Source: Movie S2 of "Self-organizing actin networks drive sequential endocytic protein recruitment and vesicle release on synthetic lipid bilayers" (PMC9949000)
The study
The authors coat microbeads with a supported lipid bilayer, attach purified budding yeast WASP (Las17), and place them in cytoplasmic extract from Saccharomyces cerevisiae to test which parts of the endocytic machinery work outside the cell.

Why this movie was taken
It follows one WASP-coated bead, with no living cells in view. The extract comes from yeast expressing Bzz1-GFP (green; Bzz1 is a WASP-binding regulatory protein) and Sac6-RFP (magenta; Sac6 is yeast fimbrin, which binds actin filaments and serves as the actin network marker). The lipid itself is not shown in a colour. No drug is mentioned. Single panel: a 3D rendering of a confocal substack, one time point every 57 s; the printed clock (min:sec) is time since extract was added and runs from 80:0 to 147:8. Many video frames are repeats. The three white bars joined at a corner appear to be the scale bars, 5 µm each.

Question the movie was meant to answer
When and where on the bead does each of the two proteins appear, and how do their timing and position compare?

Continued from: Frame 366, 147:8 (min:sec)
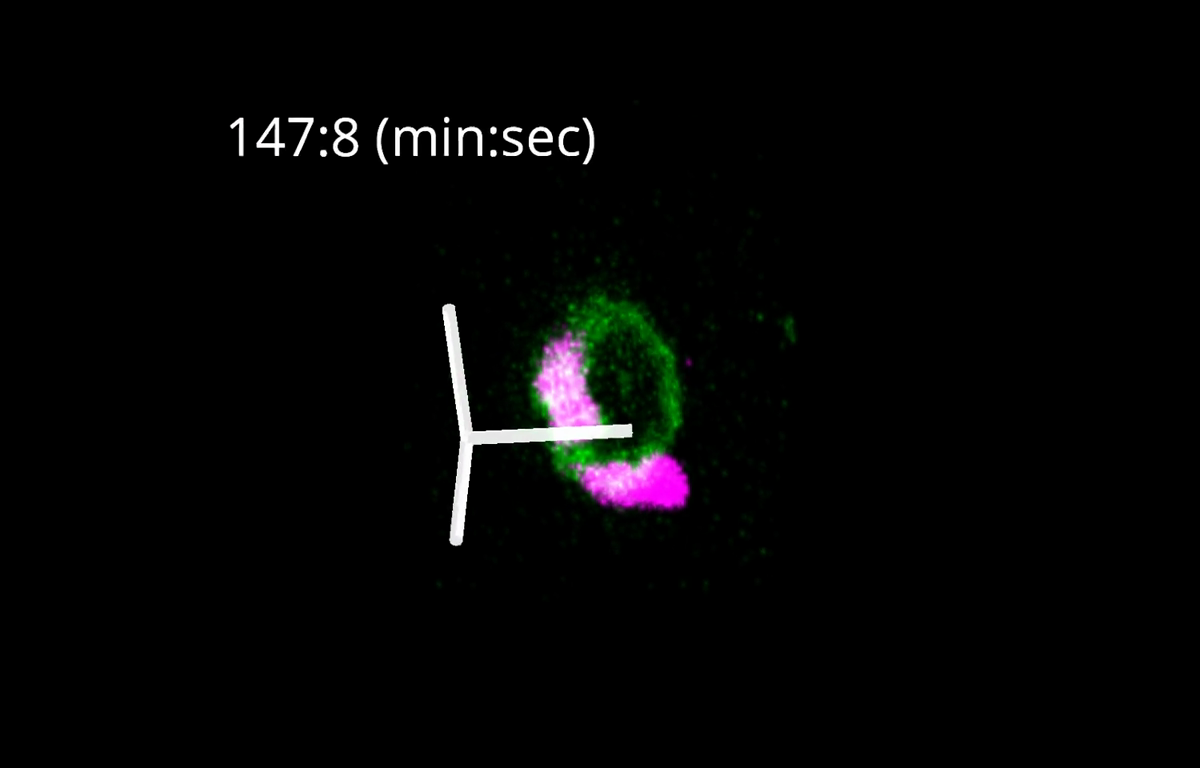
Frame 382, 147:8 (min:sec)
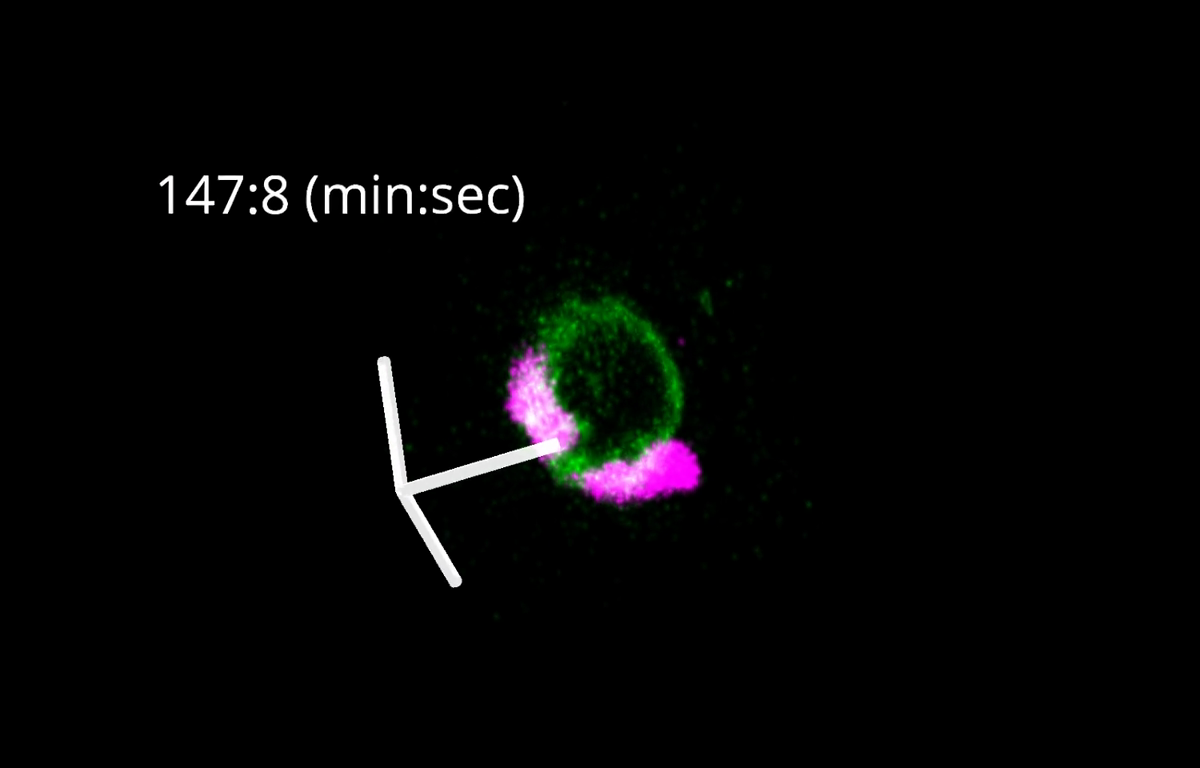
The reconstituted system is still held at 147:8, so the first actin network moving off the core, and the Bzz1 shell becoming rounder, come from the turn alone.

The inside-outside order starts to reappear in the first network. The Bzz1 fringe along its outer edge is gone, leaving that edge richer in Sac6, while Bzz1 emerges along parts of the inner side. The earlier outer fringe was therefore probably shell at another depth, not Bzz1 carried outward with the actin. Overlap still covers much of the network, so this view supports layering only moderately.

The second network keeps its overlap at the end nearer the gap and a Bzz1-poor mass at the other, now protruding beyond the shell. Outward growth from Las17 fits, but Bzz1 may also differ along the network.

Bzz1 still occupies the gap and lines the patch-free side without a Sac6 band, so Bzz1 coverage remains broader than detectable actin.

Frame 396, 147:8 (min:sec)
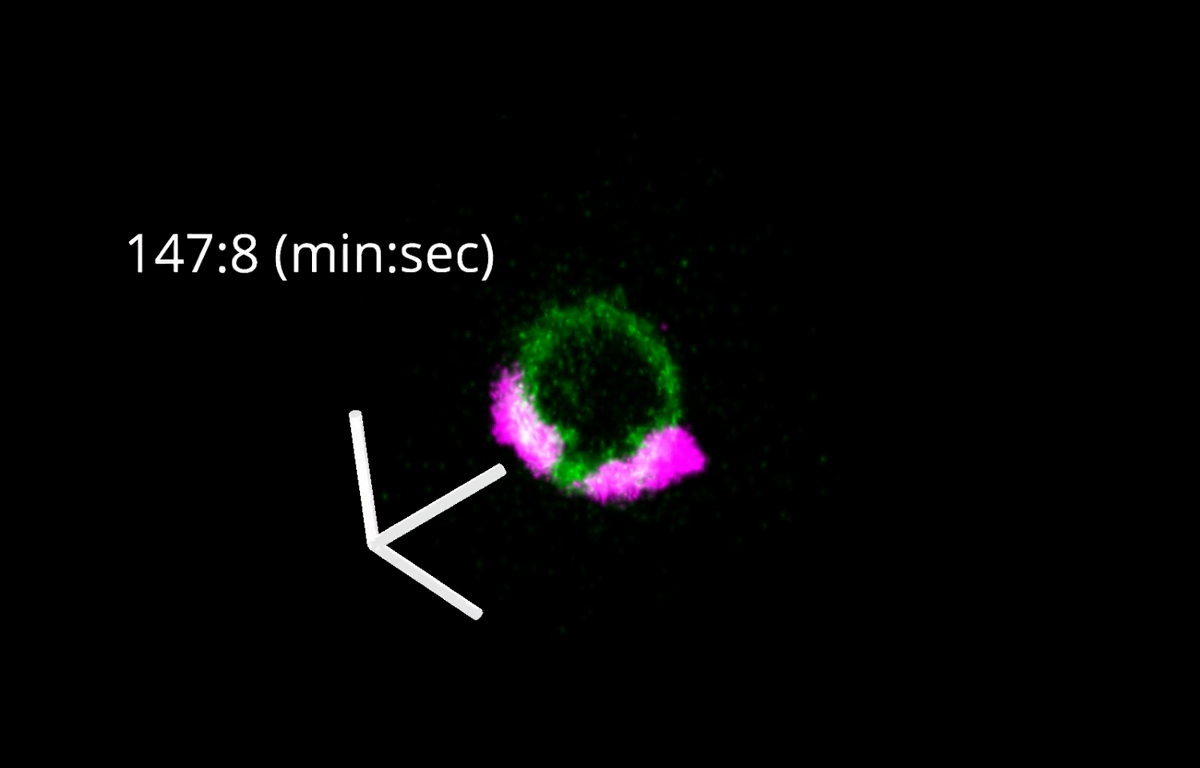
The reconstituted system is still held at 147:8, so neither protein is gained or lost; the Bzz1 shell becomes rounder only through the turn.

Layering is now clearer in the first actin network, where overlap is concentrated toward the shell and a wider outer margin is mostly Sac6. This strengthens the view that its earlier near-complete overlap was largely projection, and fits Bzz1 staying by membrane-bound Las17 while crosslinked actin builds outward. In the second network, Bzz1 lines more of the inner side, but the overlap still favours the end nearer the gap and the Bzz1-poor mass still lies at the far end, where it projects beyond the shell. Bzz1 density may therefore vary along this network as well as across it.

The gap, no longer crossed by a scale bar, contains continuous Bzz1 and little Sac6. That supports two separate sites of assembly in the rendered depth, on a surface where Bzz1 alone does not bring detectable network.

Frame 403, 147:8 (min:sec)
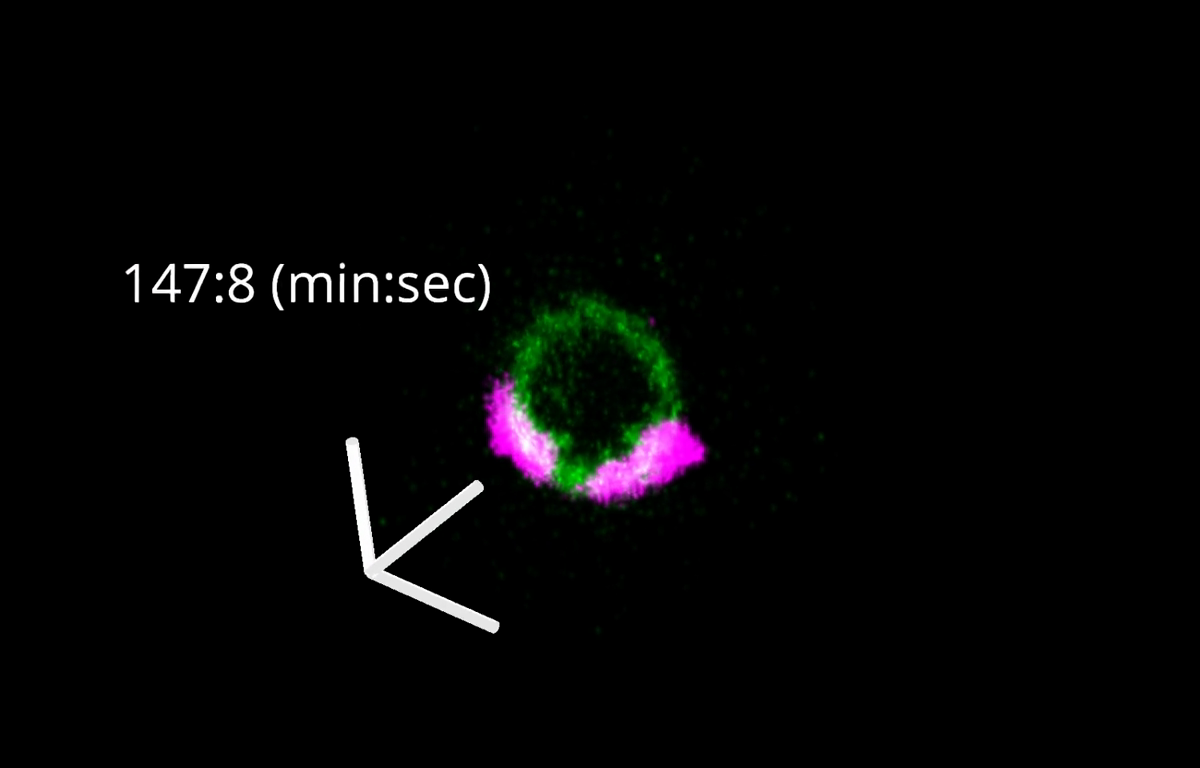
The reconstituted system is still held at 147:8, so neither Bzz1 nor actin changes, and this small further turn mainly tests the previous reading.

The layering holds and sharpens slightly in the first actin network: Bzz1 overlap narrows to a strip along the shell-facing side, leaving a broader outer margin that is mostly Sac6. This again fits Bzz1 staying near membrane-bound Las17 while crosslinked network builds outward. In the second network, overlap runs further along the inner side toward the far end, whose protruding tip remains nearly Bzz1-free. The end-to-end difference in Bzz1 that I suggested is therefore probably at least partly a viewing effect, with the tip simply being the actin furthest from the membrane.

Bzz1 still fills the gap and lines the patch-free side without a Sac6 band, so regulator coverage remains broader than detectable network.

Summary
This bead rebuilds the actin-assembly step of yeast endocytosis. Membrane-bound Las17 should activate Arp2/3 in the extract to grow branched actin, which Sac6 crosslinks, while Bzz1 can bind both Las17 and membrane. At 80 min, Bzz1 already coats nearly the whole visible shell, but Sac6 forms only a few specks at one site. By about 86 min those specks become an elongated patch. A second site is lasting from about 90 min and expands by 102 min, with small specks between the two. By 125 min these specks join the second patch in a band, while the first patch makes no net gain. Between about 125 and 139 min Sac6 rises by some two thirds in the first network, which lengthens, and doubles in the second, which nearly encloses a Sac6-poor bay. Bzz1 dims until about 144 min. By 147 min, two Sac6 networks extend roughly half a micrometre outward from a dim Bzz1 shell, separated by a Bzz1-lined gap. The later turning at 147:8 adds viewpoints, not time, and the file then runs the time-lapse backward, which is not disassembly. The turn supports Bzz1 staying near the membrane while actin builds outward, probably by insertion of new network at Las17.

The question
The movie answers this partly. Position is fairly clear: Bzz1 surrounds the shell, whereas Sac6 occupies two local networks that overlap Bzz1 on their inner side and extend beyond it. The 147:8 views facing the ring show this best; oblique views hide it by projection. For order, the 80:0 frame shows broad Bzz1 with barely any Sac6, and frames from about 84 to 139 min show Sac6 accumulating as Bzz1 dims. Bzz1 therefore precedes most Sac6 accumulation, but its arrival was before the movie, so the delay cannot be measured. The printed clock advances 79 s per time point while the legend says 57 s, so durations could be about a quarter shorter; the order is unaffected. Saturation, display thresholds and the partial depth rendered limit comparison, and nothing here tests whether Bzz1 is required.

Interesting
1. Actin assembles at a few sites despite broad Bzz1, and the gap between networks stays largely free of Sac6. Both sites lie in the half of the shell that was richer in Bzz1 early on, but so does the gap. Self-reinforcing Arp2/3 branching or patchy Las17 could explain this; in cells, actin onset is tied to Las17 and its partner Vrp1 reaching a threshold amount (PMC5559269). I am confident of the pattern in the rendered depth, unsure of the cause. Test: label Las17 and Arp2/3, image whole beads, and vary Las17 density or add preformed filaments.

2. Bzz1 loss is uneven but does not simply follow actin. Between about 85 and 143 min, the first network's surface and the Sac6-poor gap lose about 40%, while the patch-free side and the second network's surface lose about 60%. Local Las17 density may retain Bzz1 better than actin does, or Bzz1 may redistribute. Confidence is moderate, since bleaching probably contributes and early saturation blurs the comparison. Test: bleaching controls, FRAP on and off patches, and latrunculin to block assembly.

3. The networks persist for about an hour, whereas cellular patches last tens of seconds. Disassembly may be limited, or balanced by assembly. Persistence is clear; turnover is unknown. Test: Sac6 and actin FRAP, add labelled actin late to locate new growth, or add cofilin.

